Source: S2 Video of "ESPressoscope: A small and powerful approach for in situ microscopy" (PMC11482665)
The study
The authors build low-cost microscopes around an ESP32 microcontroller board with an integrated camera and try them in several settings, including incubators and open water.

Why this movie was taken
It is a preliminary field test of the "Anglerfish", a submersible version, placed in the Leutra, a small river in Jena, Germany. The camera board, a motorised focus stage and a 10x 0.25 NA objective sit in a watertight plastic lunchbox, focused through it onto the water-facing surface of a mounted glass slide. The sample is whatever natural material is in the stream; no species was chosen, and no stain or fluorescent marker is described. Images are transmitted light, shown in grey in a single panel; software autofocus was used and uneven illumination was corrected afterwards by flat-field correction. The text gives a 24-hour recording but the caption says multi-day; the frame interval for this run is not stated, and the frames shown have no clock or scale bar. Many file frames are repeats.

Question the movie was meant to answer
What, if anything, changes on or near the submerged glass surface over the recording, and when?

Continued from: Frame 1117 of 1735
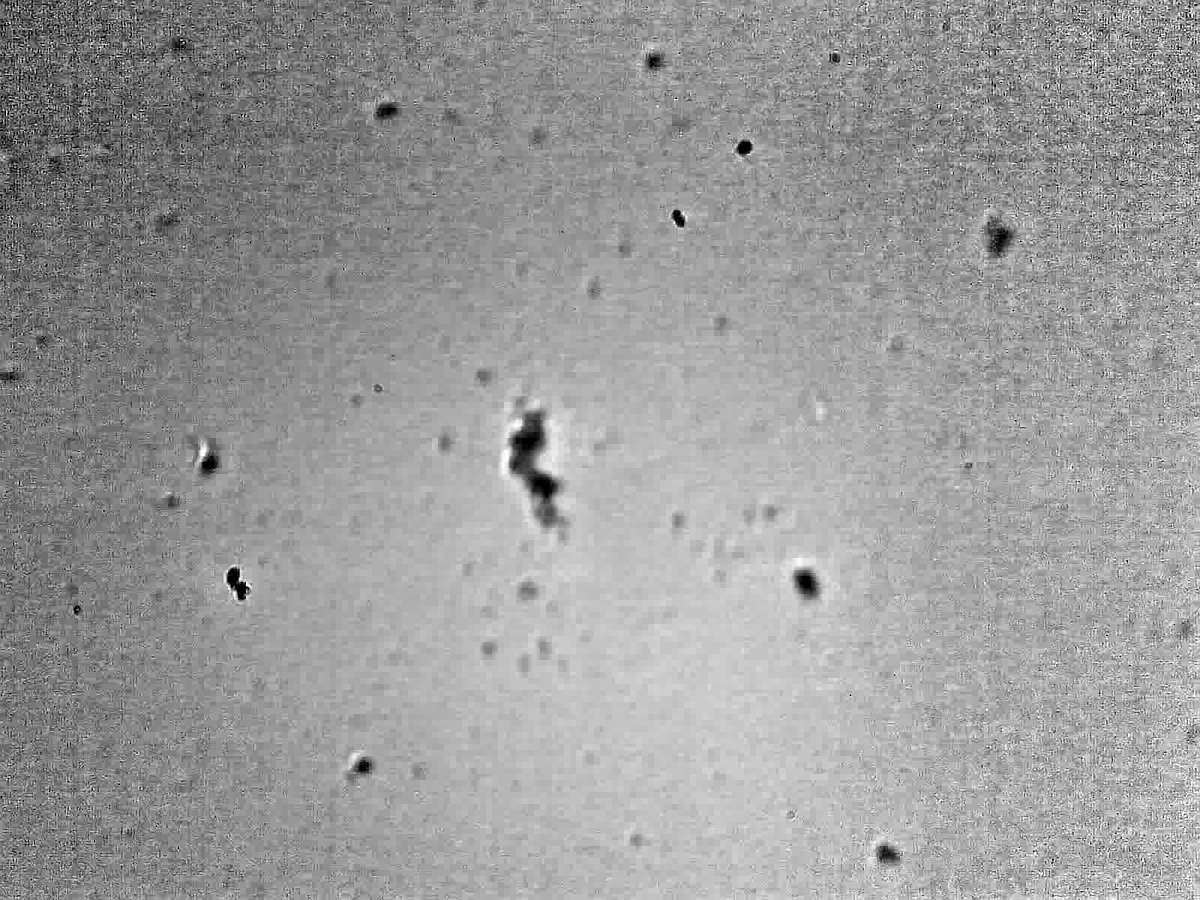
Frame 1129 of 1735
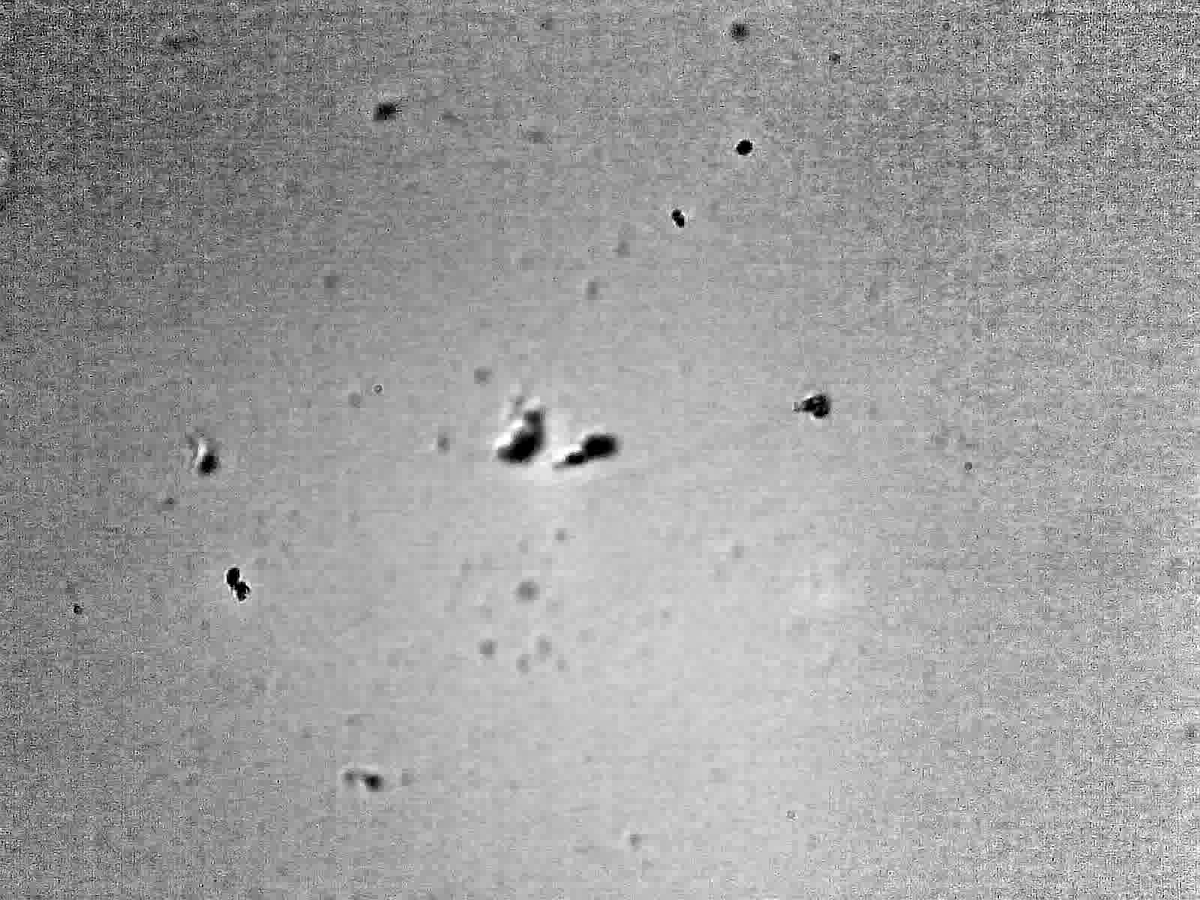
The anchored deposits have undergone another abrupt rearrangement, this time hidden by near-total darkness lasting only a few frames. When light returns, the lower part of the aggregate has apparently separated and swung beside the upper part, with the tapered end pointing back toward it. The large grain, the upper-right clump and the wanderer low on the slide have left their sites; these stay empty in even light, so this is real loss or relocation. A ragged body now on formerly empty glass between the two upper sites could be either displaced deposit or a newcomer.

Most of the fine specks between the aggregate and the large grain's old site are gone too, while the flake and the specks below the aggregate hold. The clearing was therefore local, and did not simply select tall or weakly seated pieces. A surge, debris or a brushing animal sweeping one strip of the glass is probable. This revives the link between dimming and rearrangement that I had weakened: whatever blocked the light may also have done the sweeping.

Afterwards, most deposits stay still. The body beside the low speck, now a stretched pair, tilts slightly, probably by loose pivoting. The body near the upper edge is farther right, if it is the same one.

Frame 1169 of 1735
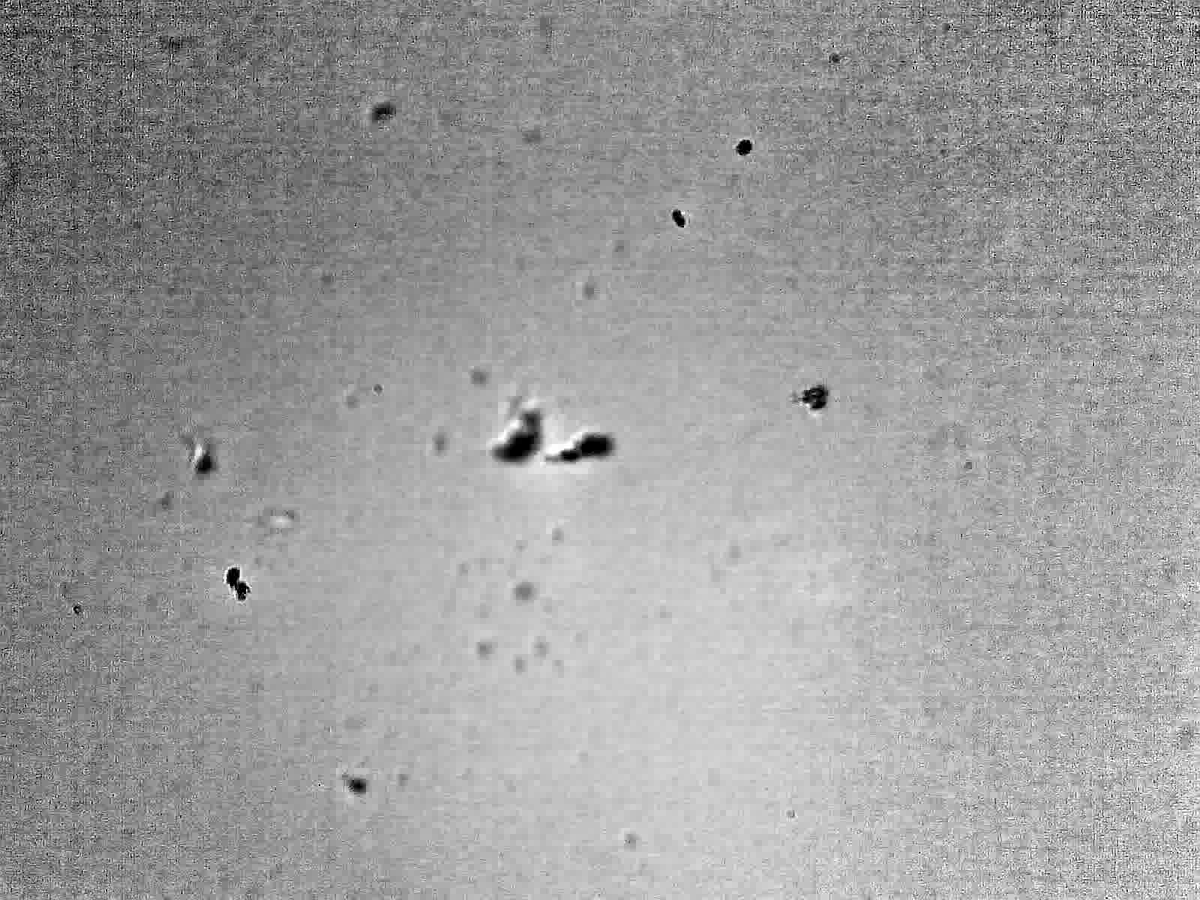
The rearranged deposits are now holding, so the pieces displaced earlier have probably reattached. The two halves of the aggregate, the flake and the specks below keep their spacing through two near-total darkenings, creeping sideways only slightly together. This weakens the link I revived between darkness and rearrangement: losing light does not by itself dislodge deposits.

Weakly held bodies still move. The body near the upper edge shifts left, comes partly back right, and is gone just before the first darkening, in even light, so it really left; drifting, rolling and crawling all remain possible. The stretched pair beside the low speck tilts, then becomes a more compact dark body, probably by turning on a loose attachment, although a contracting organism could look similar. The ragged body to the right of the aggregate stays but moves up a little against the shared drift, so it too is loosely held or alive.

A small dark body shows beside the low pair, then to its left, then below the flake, and climbs over several views toward the fixed grain there. If it is one body, it is another mover. A pale refractile body near the flake appears only at the end. No growing film is visible.

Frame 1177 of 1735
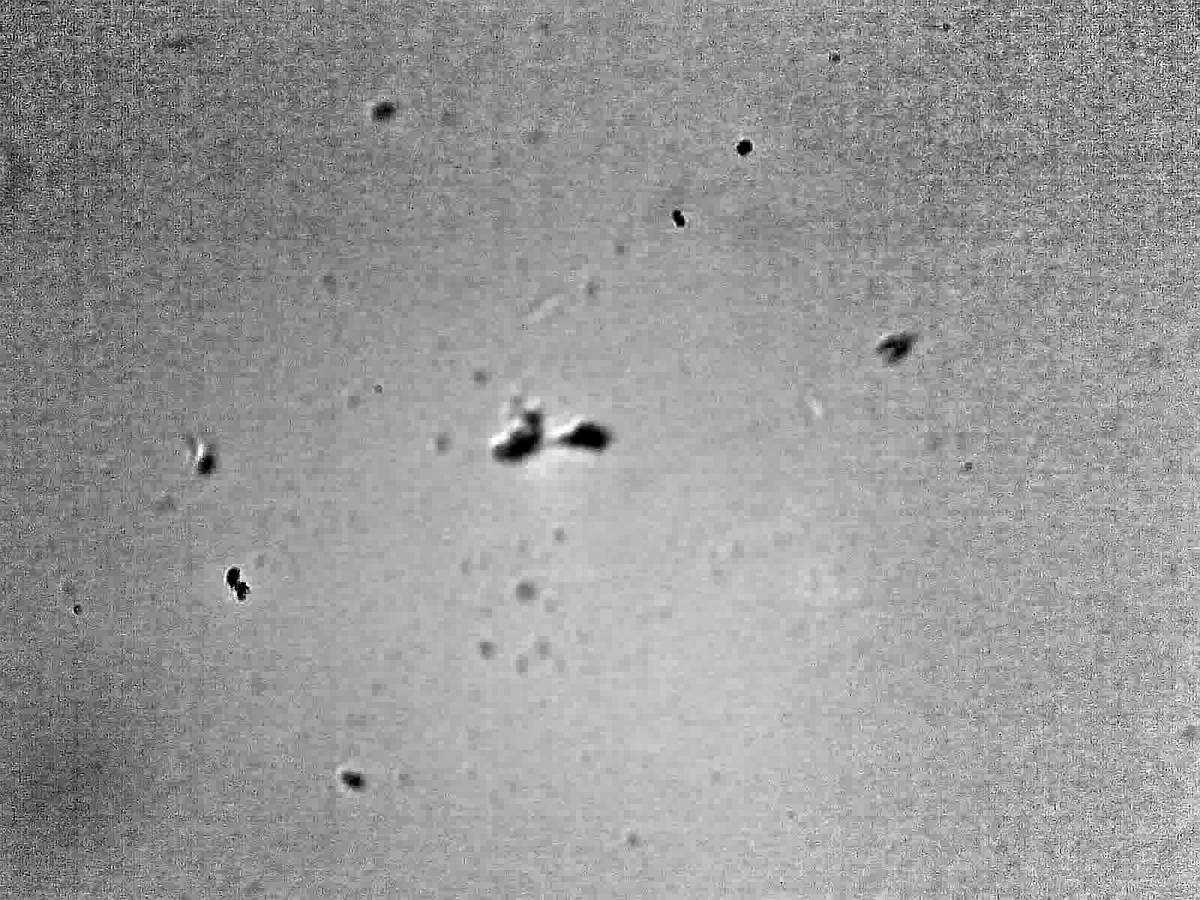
The right half of the aggregate is still hinged rather than firmly anchored, which corrects my view that both halves had reattached, and it now moves together with the ragged body. Midway the right half swings up and away from its partner, and in the same view the ragged body jumps up and to the right. By the end both have dropped back, the right half with its tapered end nearly touching the left half, while the flake and the specks below barely drift. One push therefore reached both pieces: a pulse of current, or a pull through a strand too thin to see. Mucus or a filament would allow such swinging, but none is visible. A shadow crosses the right side just beforehand, which does not prove a cause.

Because it moves in time with a passive piece, the ragged body is more probably being dragged than crawling, although it also changes outline. A pale refractile speck stays at its old site, perhaps residue or a particle it had covered.

The body beside the low speck turns and edges away from it, against the shared drift. The pale body near the flake is gone by the next view. A thin, pale rod, possibly a diatom or filament, appears above the aggregate in the last two views, too briefly to show attachment.

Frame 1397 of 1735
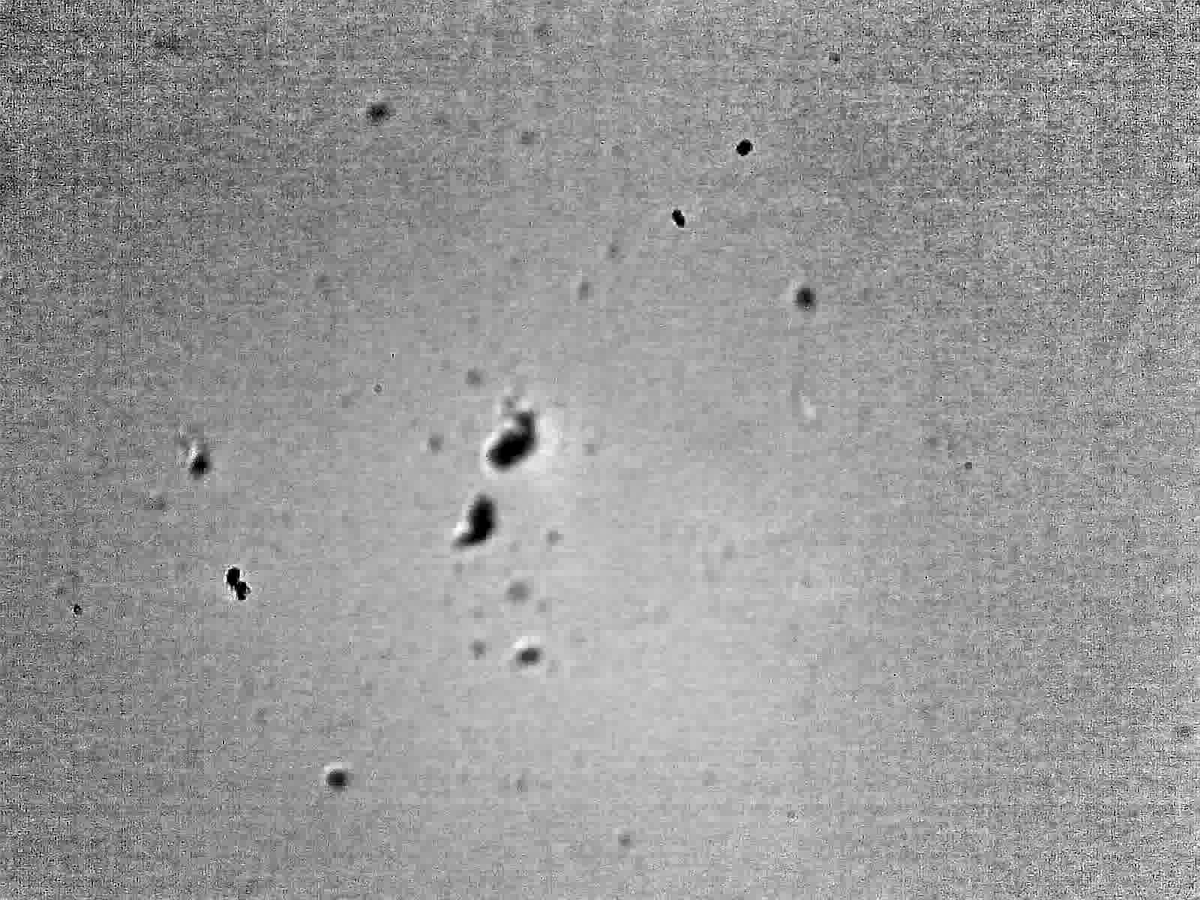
The right half of the aggregate and the ragged body sway like parts of one loose assembly, until it gives way. Through more than half of the interval they rise and fall in step (correlation about 0.95), while the flake and low body stay still. A blurred dark form above the aggregate, and later one beside the ragged body, sway with them; being out of focus, they probably hang in the water off the glass. Pulsing current dragging on linked material fits better than crawling, though no strand is seen. In turbulent flow, biofilm streamers, filaments trailing from an attached base, also oscillate (PMC11735801).

The ragged body works rightward, then it and both blurred forms vanish at once, with the right half still beside its partner. In the next sampled view the right half lies below its partner, tapered end pointing away, and the swaying has stopped. The hanging material probably tore free and let the piece roll and re-catch.

A small body then enters at the lower edge, climbs right, turns left over many consecutive views, slows, and stops among the specks below the aggregate, where it stays. This suggests a crawler pausing, or capture. A compact body also settles at the upper right late on and holds its place. The thin rod left quickly. No film growth or division is visible.

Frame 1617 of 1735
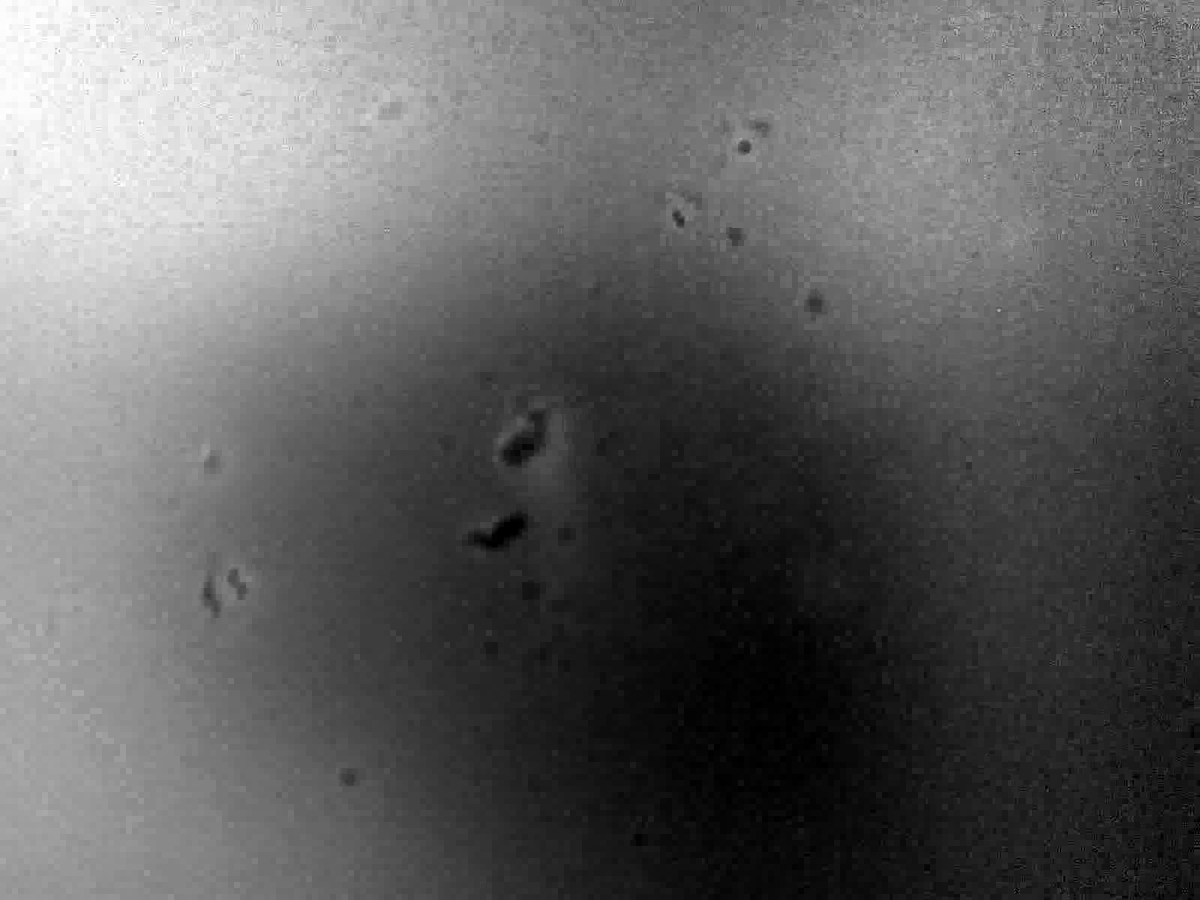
The right half of the former aggregate, now below its partner, is turning slowly on the glass. It goes steadily from steeply oblique to nearly level as its broad end swings away and down, while its tapered tip barely moves beyond the shared drift. Attachment near that tip is therefore probable. Shear on a weakly glued particle would explain this without life.

The small body among the specks had only paused. It leaves, travels down and right, then back left, and exits near the lower edge, which favours a crawler over a captured grain. Later another small body enters at the upper edge and wanders down among the specks above the aggregate and rightward, with reversals. Both could still be rolled by eddies. The compact arrival at the upper right stays put. A large oval body with a granular interior lies between the flake and the aggregate in one view, and a dark spindle shows once below the aggregate; both were passing.

A broad, smooth shade deepens over the later views while the main deposits keep their places. Its pattern matches the early dim spell, which cleared and left them unchanged, so it is changed lighting, not a film. The faint form beside a fixed dirt spot at the left is probably that spot's displaced shadow, since the fixed grains at the upper right gain similar partners. No clear growth or division appears.

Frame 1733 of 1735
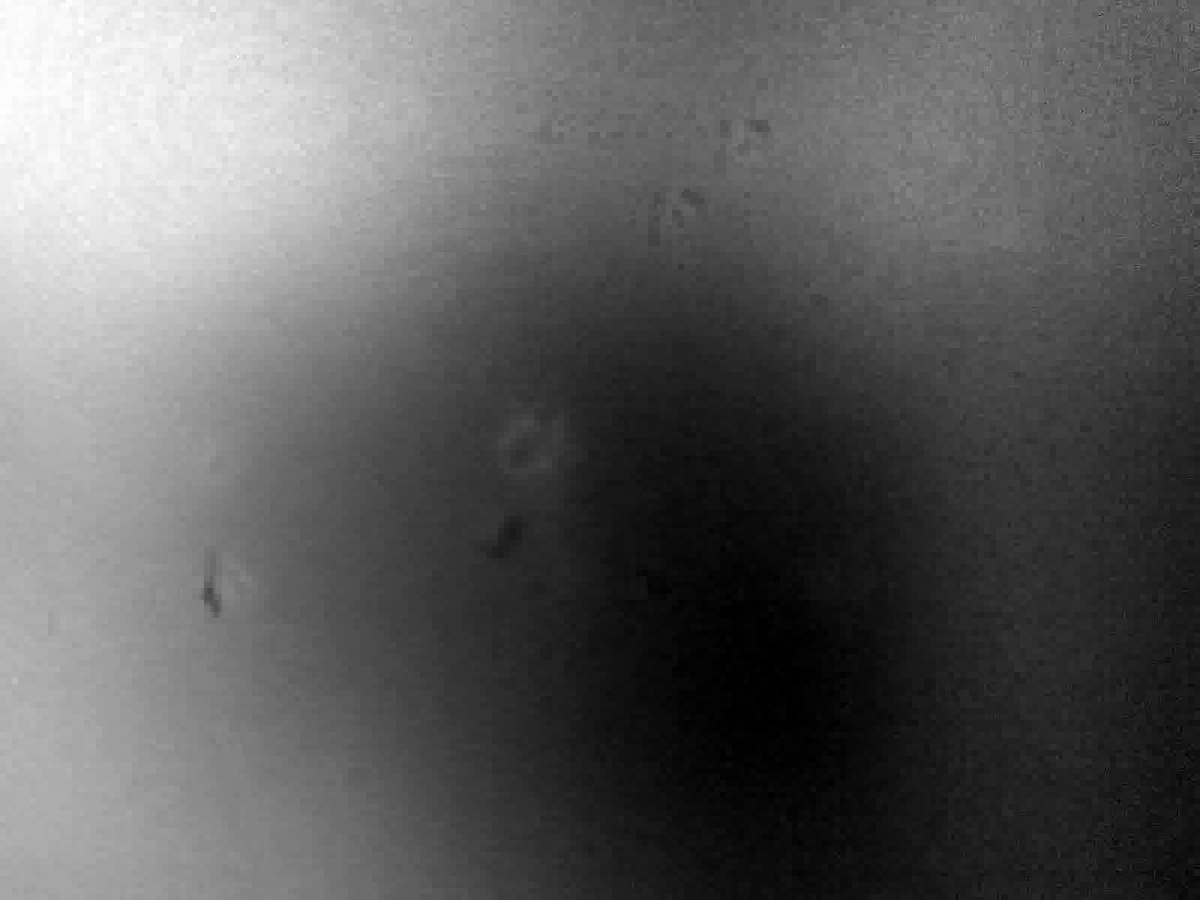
The deposits on the slide are mostly still attached while their contrast fades, and one small body continues to travel among them. The aggregate appears to change from a dark core to a pale centre with a faint rim. That is probably not a cell emptying: a pale patch lay at nearly this place in the first frames, before any deposit sat there, so it is likely left by the illumination correction and shows through as the real contrast fades. How well the aggregate itself persists there is uncertain, and the missing fine specks cannot be called detached.

The piece below the aggregate sits more obliquely late on, having rocked to and fro, as a weakly glued particle would under changing shear; the fading contrast may exaggerate this.

The mover, if it is one body throughout, wanders near the upper-right specks, then descends leftward past the aggregate and turns down beside it. A crawling protist or small grazer fits, but eddies still could roll a grain this way.

Overall, the recording shows settling, rearrangement and loss, and possibly grazers; no growth or division is resolved. The persistent shade is not evidence of a biofilm.

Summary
A submerged surface gains material when current delivers it and adhesion holds it, and loses it to shear or grazing. Frame numbers are the only clock here. From frames 1 to 473, sparse grains and clumps drift together, probably with a settling mount. A few particles come and go, one clump relocates (between 118 and 121) and one new particle attaches near the upper left (by 169). Between 487 and 490, weakly held clumps leave their sites and a longer aggregate stands where the upper deposit was; it lasts to 1117. Compact bodies that turn and reverse independently appear briefly at 61 to 79 and repeatedly from 604 on, plausibly protists or small grazers, although eddies could roll grains this way. Larger translucent bodies with internal texture pass at 661 to 667, 700 to 706 and 1582. Between 1117 and 1123, across a dark frame, the aggregate splits and a strip of deposits is cleared. One half then sways in step with a ragged body (1174 to 1270), drops below its partner (by 1276) and turns slowly until about 1600.

By 1733, uneven shading hides most detail. Its pattern matches that of the dim spell at 121 to about 166, which cleared with the deposits intact, so it is changed lighting. The aggregate's pale centre is probably a flat-field ghost, so its persistence there is uncertain, and the form beside the left dirt spot is probably that spot's displaced shadow.

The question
The movie answers this partly. Material on the glass changes throughout: particles arrive, stay or leave, with abrupt rearrangements between 487 and 490, between 1117 and 1123, and between 1273 and 1276. Comparing frames 473, 953 and 1129 shows the aggregate form and then split, and the upper-right clump and large grain disappear from their sites. Bodies move independently of the deposits, mostly between 604 and 1723. No growth, division or continuous film is resolved, but bacteria could be present below the resolution limit. Causes and identities remain open, because the material is unlabelled and the key steps fall between frames or in the dark. Elapsed time cannot be assigned without a clock, and the late shading is not evidence of biofilm.

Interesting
1. Compact bodies of similar size step by roughly their own length, pause, reverse and move out of time with one another. One stops among the specks for about 60 frames (about 1345 to 1405), then travels on. They could be crawling protists or small grazers searching the surface. Confidence is moderate, since near-wall eddies remain possible. Faster, higher-magnification imaging, with killed or inert particles as controls in the same flow, would test this.

2. The displaced half of the aggregate, the ragged body and two out-of-focus forms sway together (1177 to 1270) while neighbouring deposits stay still; the half relocates just after the others vanish, and later turns about its tapered tip. A hanging strand that tore free, leaving a point of glue, could explain this; biofilm streamers oscillate in turbulent flow (PMC11735801). Confidence is high for the shared motion, moderate for attachment near the tip and low for a strand. Lectin staining of recovered slides and imaging at several focal depths could test it.

3. The rearrangement at 1117 to 1123 removes the large grain and also most fine specks beside it, while the flake and the fine specks below the aggregate survive. A local sweep by debris or an animal may explain this better than size-dependent adhesion. Confidence is high for the pattern and low for the cause. A second, side-view camera, and size-graded beads on clean and biofilm-conditioned glass, would separate these.

